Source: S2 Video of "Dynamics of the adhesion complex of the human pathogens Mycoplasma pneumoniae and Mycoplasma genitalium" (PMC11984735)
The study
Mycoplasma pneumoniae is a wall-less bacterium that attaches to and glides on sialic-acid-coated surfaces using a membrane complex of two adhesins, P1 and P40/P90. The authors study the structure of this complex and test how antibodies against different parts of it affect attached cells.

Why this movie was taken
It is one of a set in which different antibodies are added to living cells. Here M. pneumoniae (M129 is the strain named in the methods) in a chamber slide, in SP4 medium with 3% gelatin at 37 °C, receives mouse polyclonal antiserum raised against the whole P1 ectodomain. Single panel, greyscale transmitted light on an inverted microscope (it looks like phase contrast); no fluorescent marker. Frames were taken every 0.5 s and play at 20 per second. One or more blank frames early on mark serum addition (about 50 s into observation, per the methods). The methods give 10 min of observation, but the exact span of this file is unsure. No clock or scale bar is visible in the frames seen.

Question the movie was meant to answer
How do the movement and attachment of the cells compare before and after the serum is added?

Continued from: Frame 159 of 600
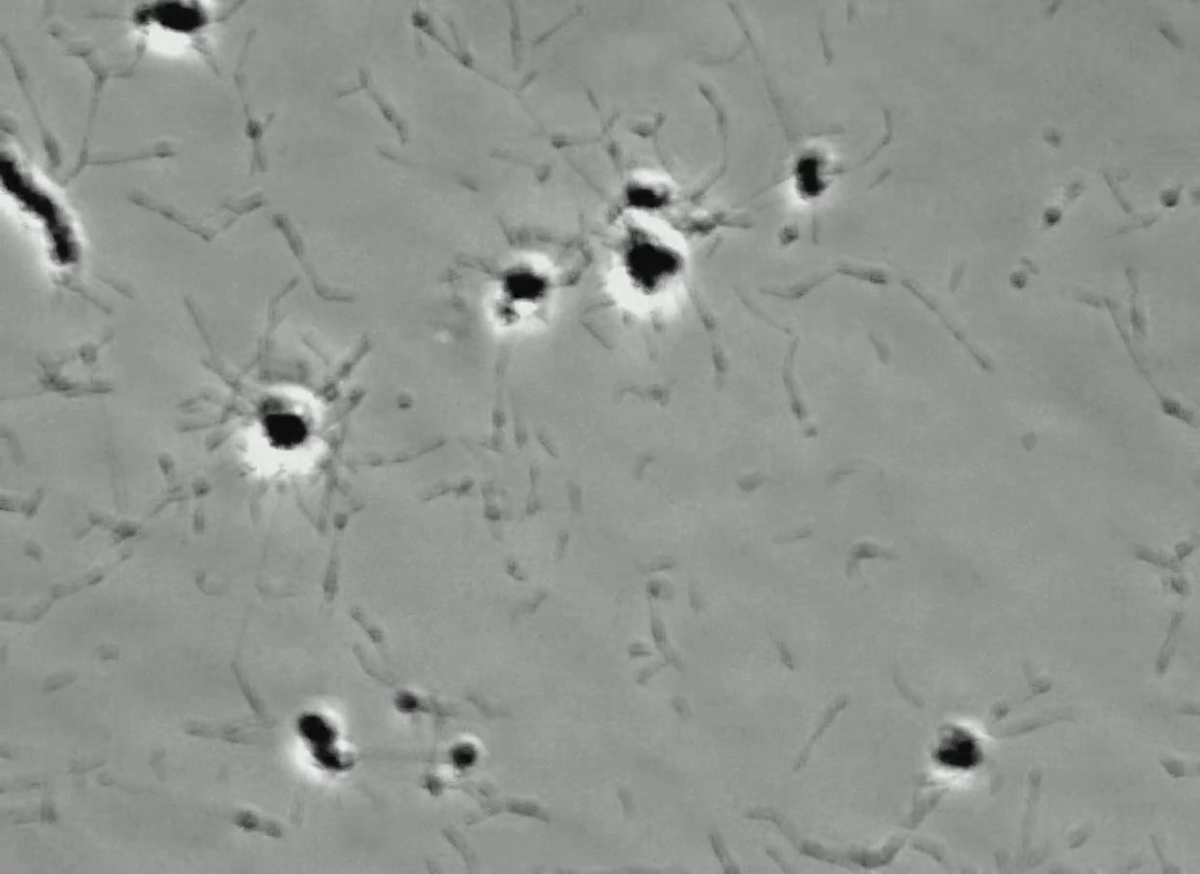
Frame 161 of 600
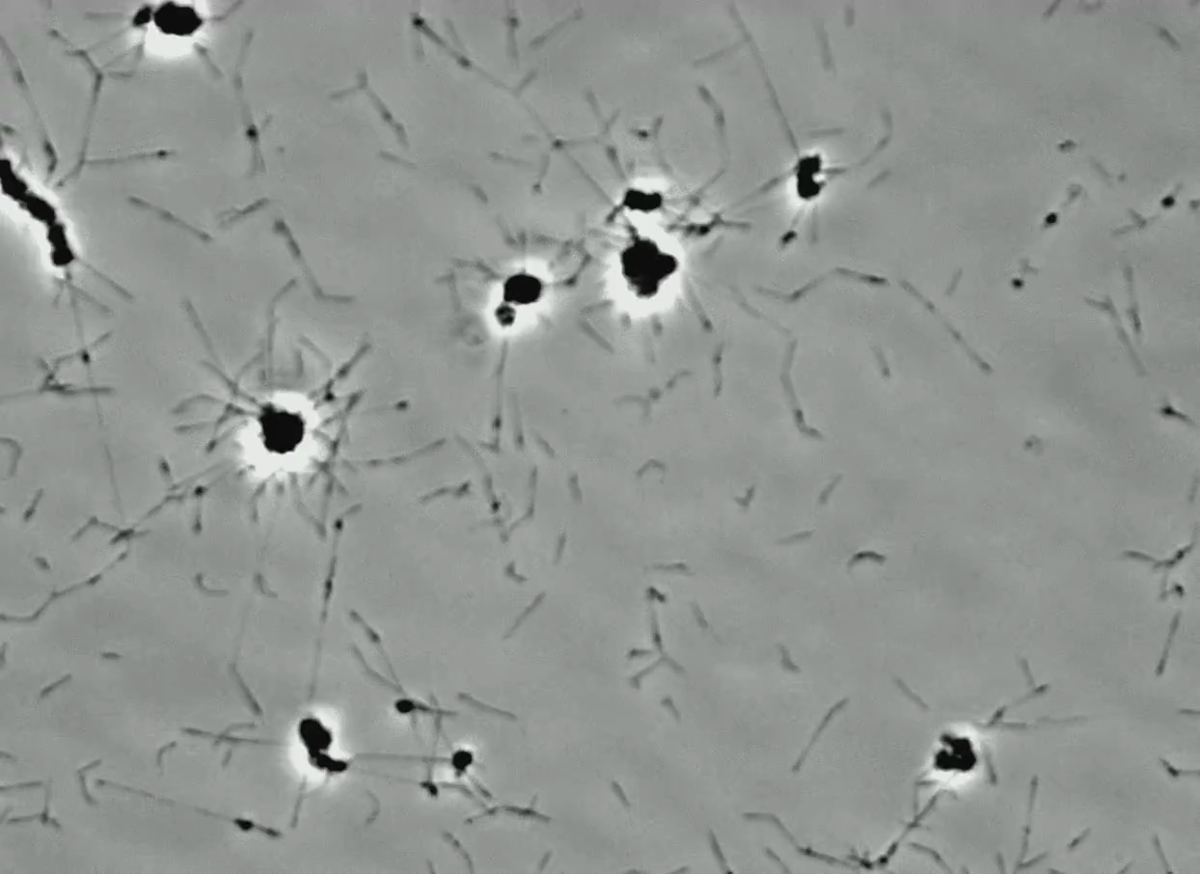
The cells have not changed state in these two frames. Nearly nine in ten loose cells, the anchored chains and the aggregates hold where they were, so the adhesion complexes are still providing attachment across the surface. Sharp focus brings back thin rods and connecting threads, including the fine filament at the lower left and the thread rising from the two-lobed aggregate. Loose cells are as plentiful as before the blur, which argues against release.

Loose cells still move a little: several in the open centre shift or turn by a fraction of their length, and hooked or arched shapes persist now that they are sharp, so the curling is not a product of blur. A small group below the central clumps lengthens as a rod extends from it.

The pale body left of the central clump stays blurred while attached cells are crisp, and drifts toward that clump. It is thus probably suspended above the glass, though whether it is a detached cell or debris is unclear.

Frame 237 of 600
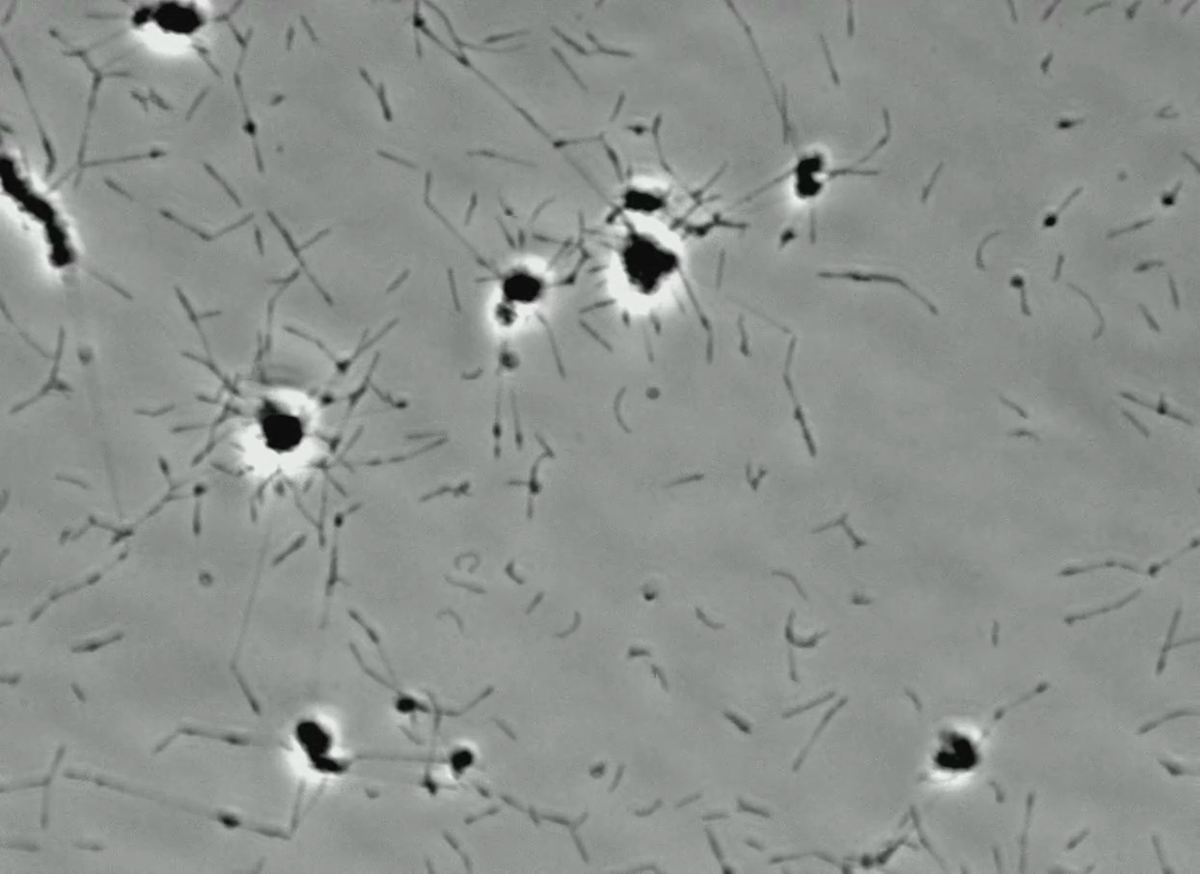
Gliding has now clearly slowed across the population while attachment holds. Only 24% of the loose cells that can be followed advance by more than about 0.3 body length in four frames, against 41% before serum. Over 46 frames, 56% keep their place, against 21%. Those that still move keep most of their earlier stride, so the change is mainly that more cells are parked. Loose cells are as plentiful as soon after serum, so they have stopped rather than left. Antibody probably leaves many P1 complexes gripping but unable to finish the cycle; in other work, monoclonal antibody against P1 also slowed gliding with time (PMC4923136). Ageing or handling could contribute.

Hooks, arcs and near-rings persist in the open centre and on the right, without becoming commoner. One curled cell below the central clumps stays almost in place for much of the interval, then opens into a broader arc: it keeps reshaping but barely travels. Blocked P1 at some contacts, with working P1 at others, could explain this.

The chain right of the central clump loses both end segments, and the lower-right aggregate loses many peripheral filaments. Yet a rod joins the smaller central aggregate as an angled arm, so contacts still exchange rather than lock. Small round bodies now rest among the cells; they could be settled debris or rounded cells.

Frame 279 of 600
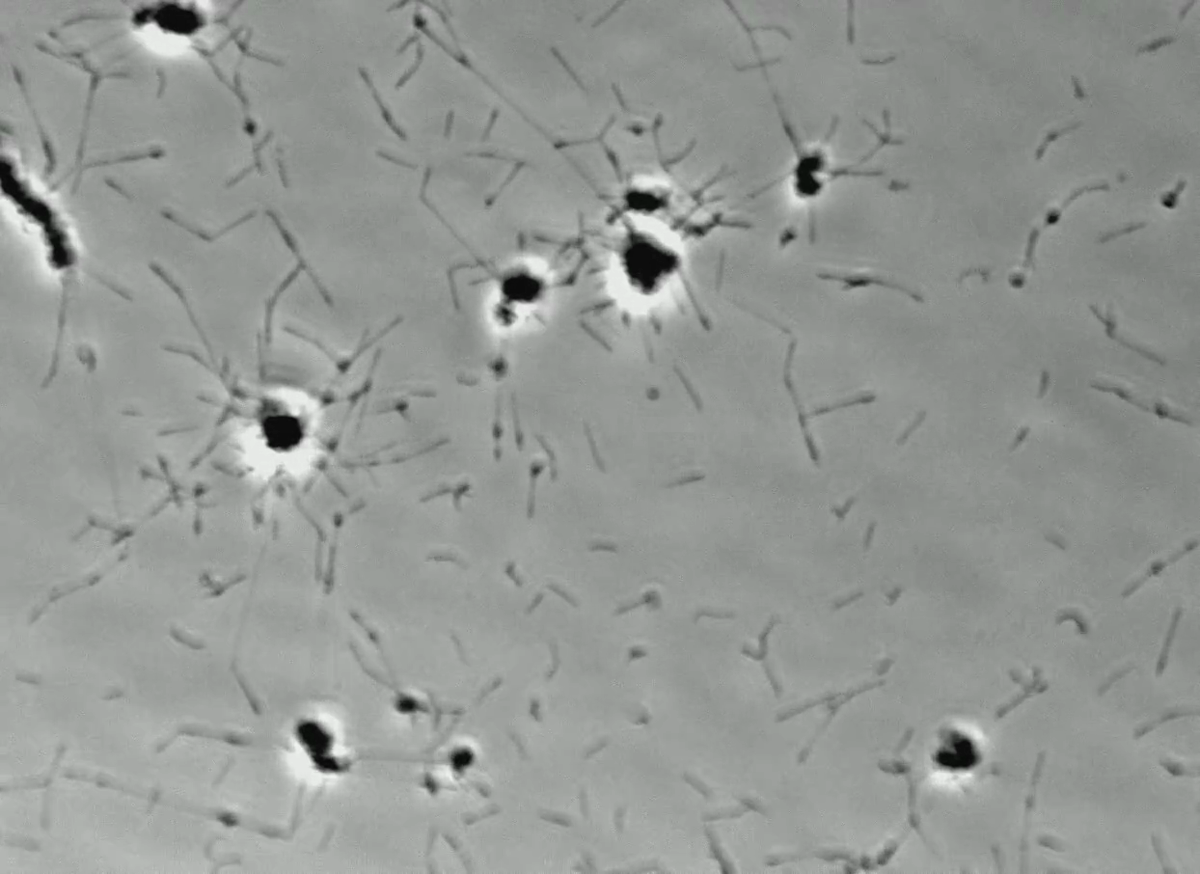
Gliding stays reduced but is not abolished, and the loose cells remain attached. About 27% of those that can be followed still advance appreciably in four frames, against 41% before serum, so P1 must still complete its cycle in some cells. Below the large left aggregate, what appears to be one rod creeps steadily for about three body lengths over some 40 frames and ends against a small round body that has not moved. Its pace is under half that typical of moving cells before serum, which fits traction with fewer working P1 complexes.

Curling persists but is reversible. The ring-shaped cell in the open centre keeps its form for part of the interval and is then lost, and fewer tight rings remain by the end, although focus is slightly softer. Any antibody effect on bending looks patchy or intermittent.

Contacts form in several places: the chain below and right of the central clump gains a side arm, and an arched chain joins two dark nodes at upper right. Antibody bridging could stabilise such meetings, but the chain near the small lower aggregate disperses, and similar joining occurred before serum. Large aggregates hold, with no clear mass release.

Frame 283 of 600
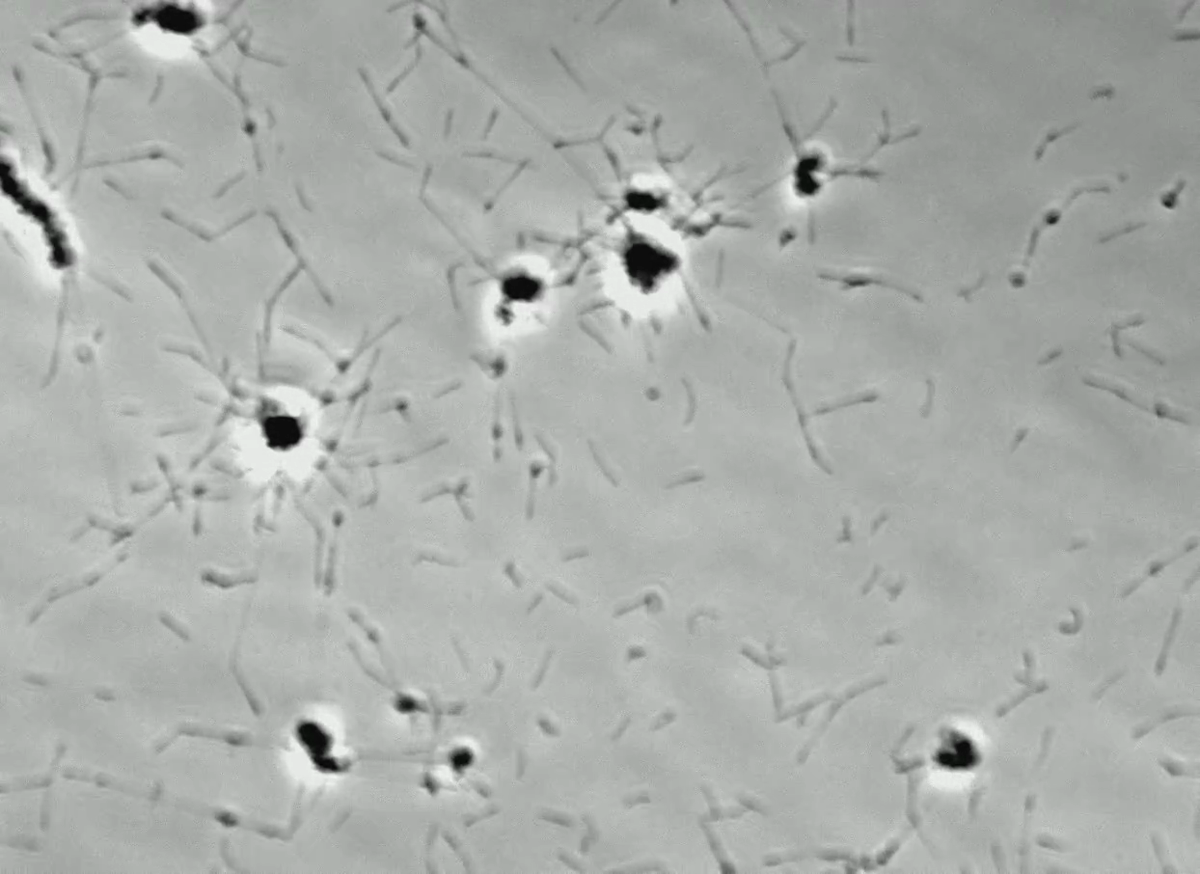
The loose cells are still gliding and holding on, so some P1 must still bind and release well into the serum exposure. Over these few seconds many rods shift or turn by less than about a body length, each in its own direction, while the large aggregates and long chains stay fixed.

Bending changes within seconds and in both directions. A hooked cell above the lower-right aggregate tightens almost into a ring, and straight rods below the central clump and farther right give way to bowed ones, while a bent rod below the large left aggregate straightens. The drop in tight rings I noted at frame 279 was therefore probably not a trend. Uneven traction remains a plausible cause, but ordinary steering would also do this.

Contacts also reshape quickly. A splayed group below the left aggregate folds into a compact bent form in about one frame, then holds. Left of the lower-right aggregate, a Y-shaped group reaches a neighbouring chain and touches it. Antibody bridging is possible, but chance meeting is enough to explain it.

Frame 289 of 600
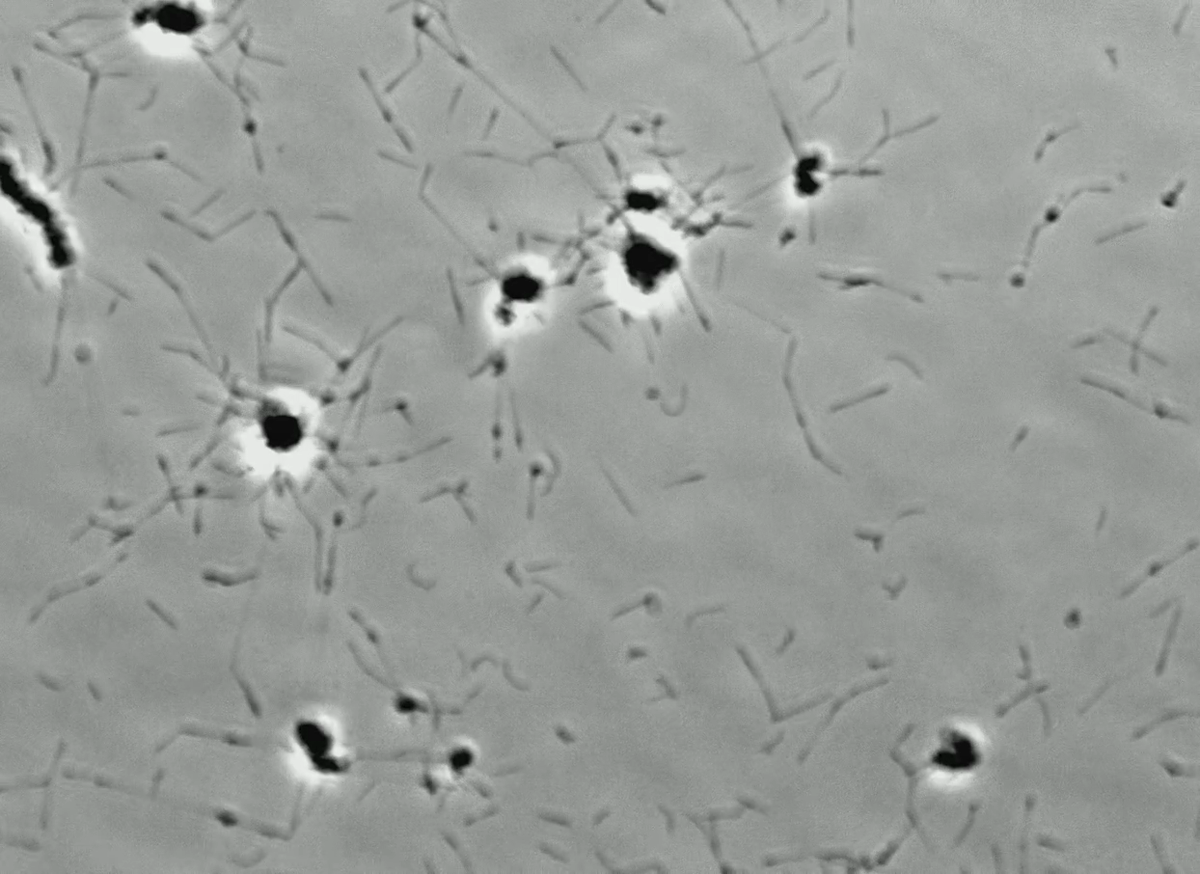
Single cells still glide and hold on over these few seconds, but only about a quarter of those that can be followed advance appreciably, so P1 is completing its cycle in a minority of them. The bowed cell beyond the long chain right of the central clump turns steadily and travels about a body length toward that chain, staying curved. Curvature therefore does not by itself mean that traction has failed.

One cell fares differently. The hooked cell above the lower-right aggregate closes within two or three frames into a compact dark body, then stays in place. It may have curled onto itself around a persistent attachment or tilted partly off the glass; either could follow from antibody blocking some of its P1, but one cell cannot establish that.

Contacts still let go: the side rod slips free of the long chain, and rods leave the junction of the V-shaped group left of the lower-right aggregate. At far right, one rod swings across another into an X, while a third approaches. Aggregates hold, and neither general crosslinking nor mass release is evident.

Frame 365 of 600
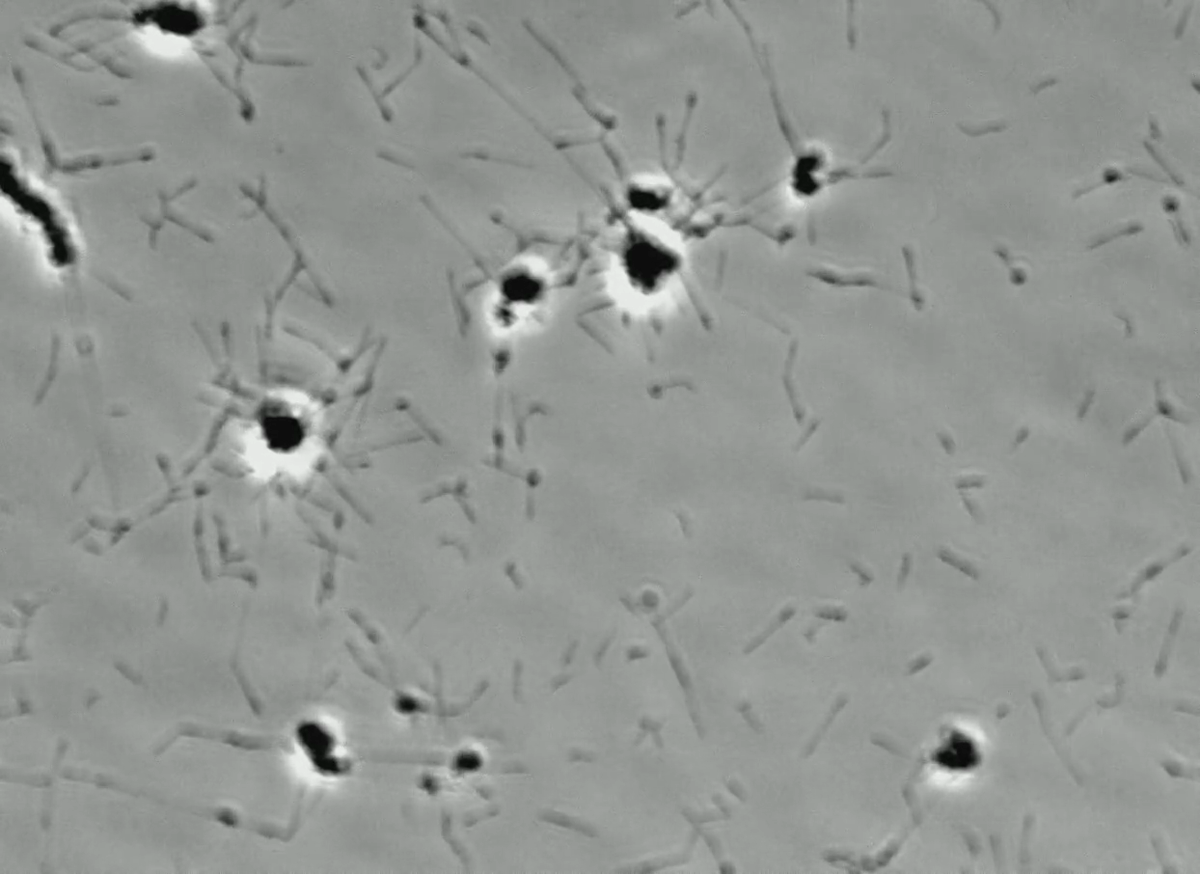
The slowdown is deepening while attachment holds. About 22% of the loose cells that can be followed now advance by more than about 0.3 body length in four frames, against 41% before serum, and the movers' stride is about a fifth shorter. More than half of loose cells keep their place over 46 frames, against a fifth earlier. Longer exposure has probably left more P1 bound and unable to complete its cycle, although a minority of cells still travels.

To the right of the central clump, what seems to be one rod advances slowly by about two body lengths. It meets the tip of the anchored chain, crosses it and continues to the other side, though still touching. That contact has not locked, which argues against strong antibody bridging there.

Nearby, the long oblique chain bends at its far end and sheds that segment. The far-right X and the V-shaped group disperse too, while a new chain meets the round body below centre.

The hooked cell below the central clump closes into a ring, then reopens into an arc almost in place, as if held locally while its body flexes. Most loose cells are fairly straight, so curling is not a progressive antibody effect. Aggregates hold, without clear mass release.

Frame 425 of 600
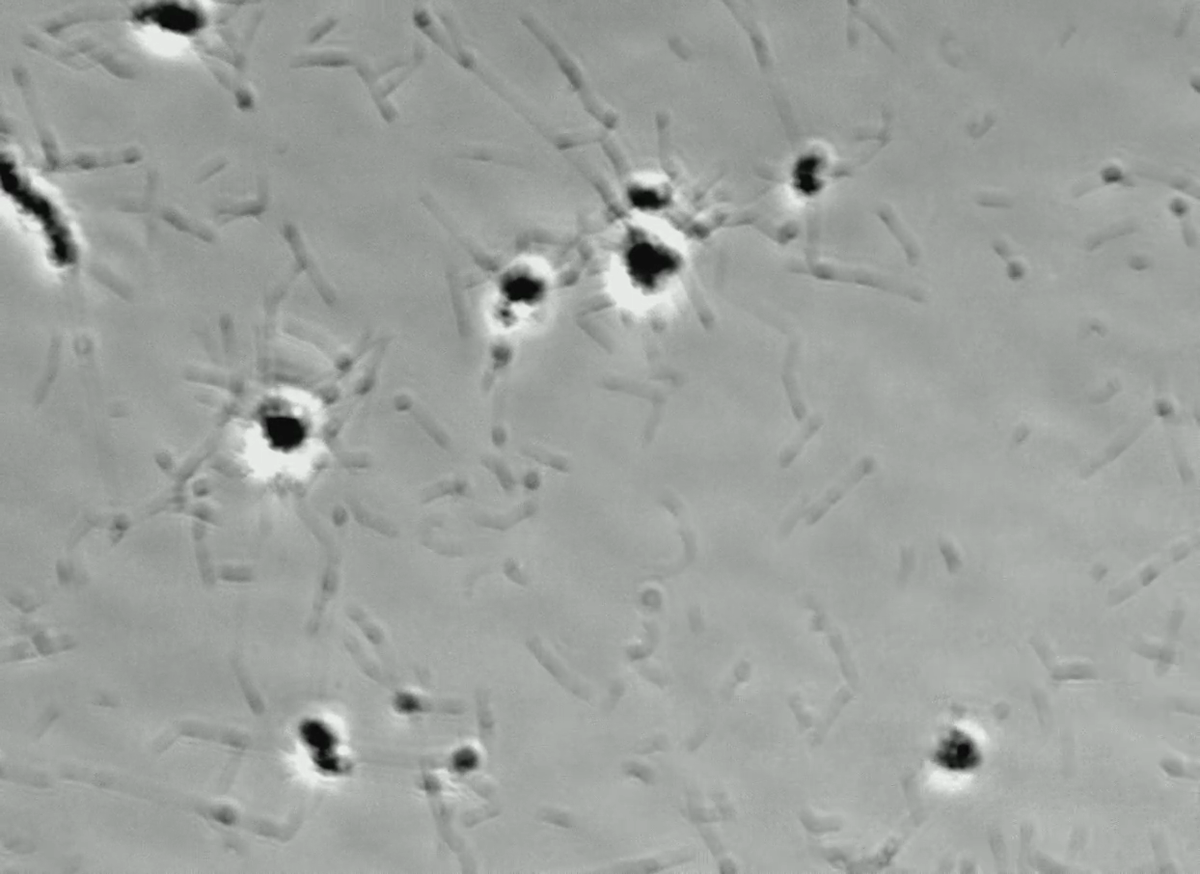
The loose cells are parking rather than losing grip. Only about 15% of those that can be followed advance by more than about 0.3 body length in four frames, against 41% before serum, and the movers' stride is about a third shorter. Their total number does not fall. Short rods do become sparser in the open area above the lower-right aggregate, but this is local, no lift-off is caught, and cells could have glided away or joined chains. Soft focus makes the exact drop in movement uncertain. Antibody has probably stalled the P1 cycle in many cells without freeing their hold.

One short rod there stays put through the second half of the interval, and an oblique pair settles nearby and holds, while another rod keeps changing position. Moving and parked cells thus lie side by side, as if antibody had spared some.

The large left aggregate shows fewer peripheral filaments, partly because blur hides thin ones, and the chain at the round body below centre loses its long arm. Right of the central clump, however, rods link into an angled chain. Release and joining thus coexist; the large aggregate cores hold.

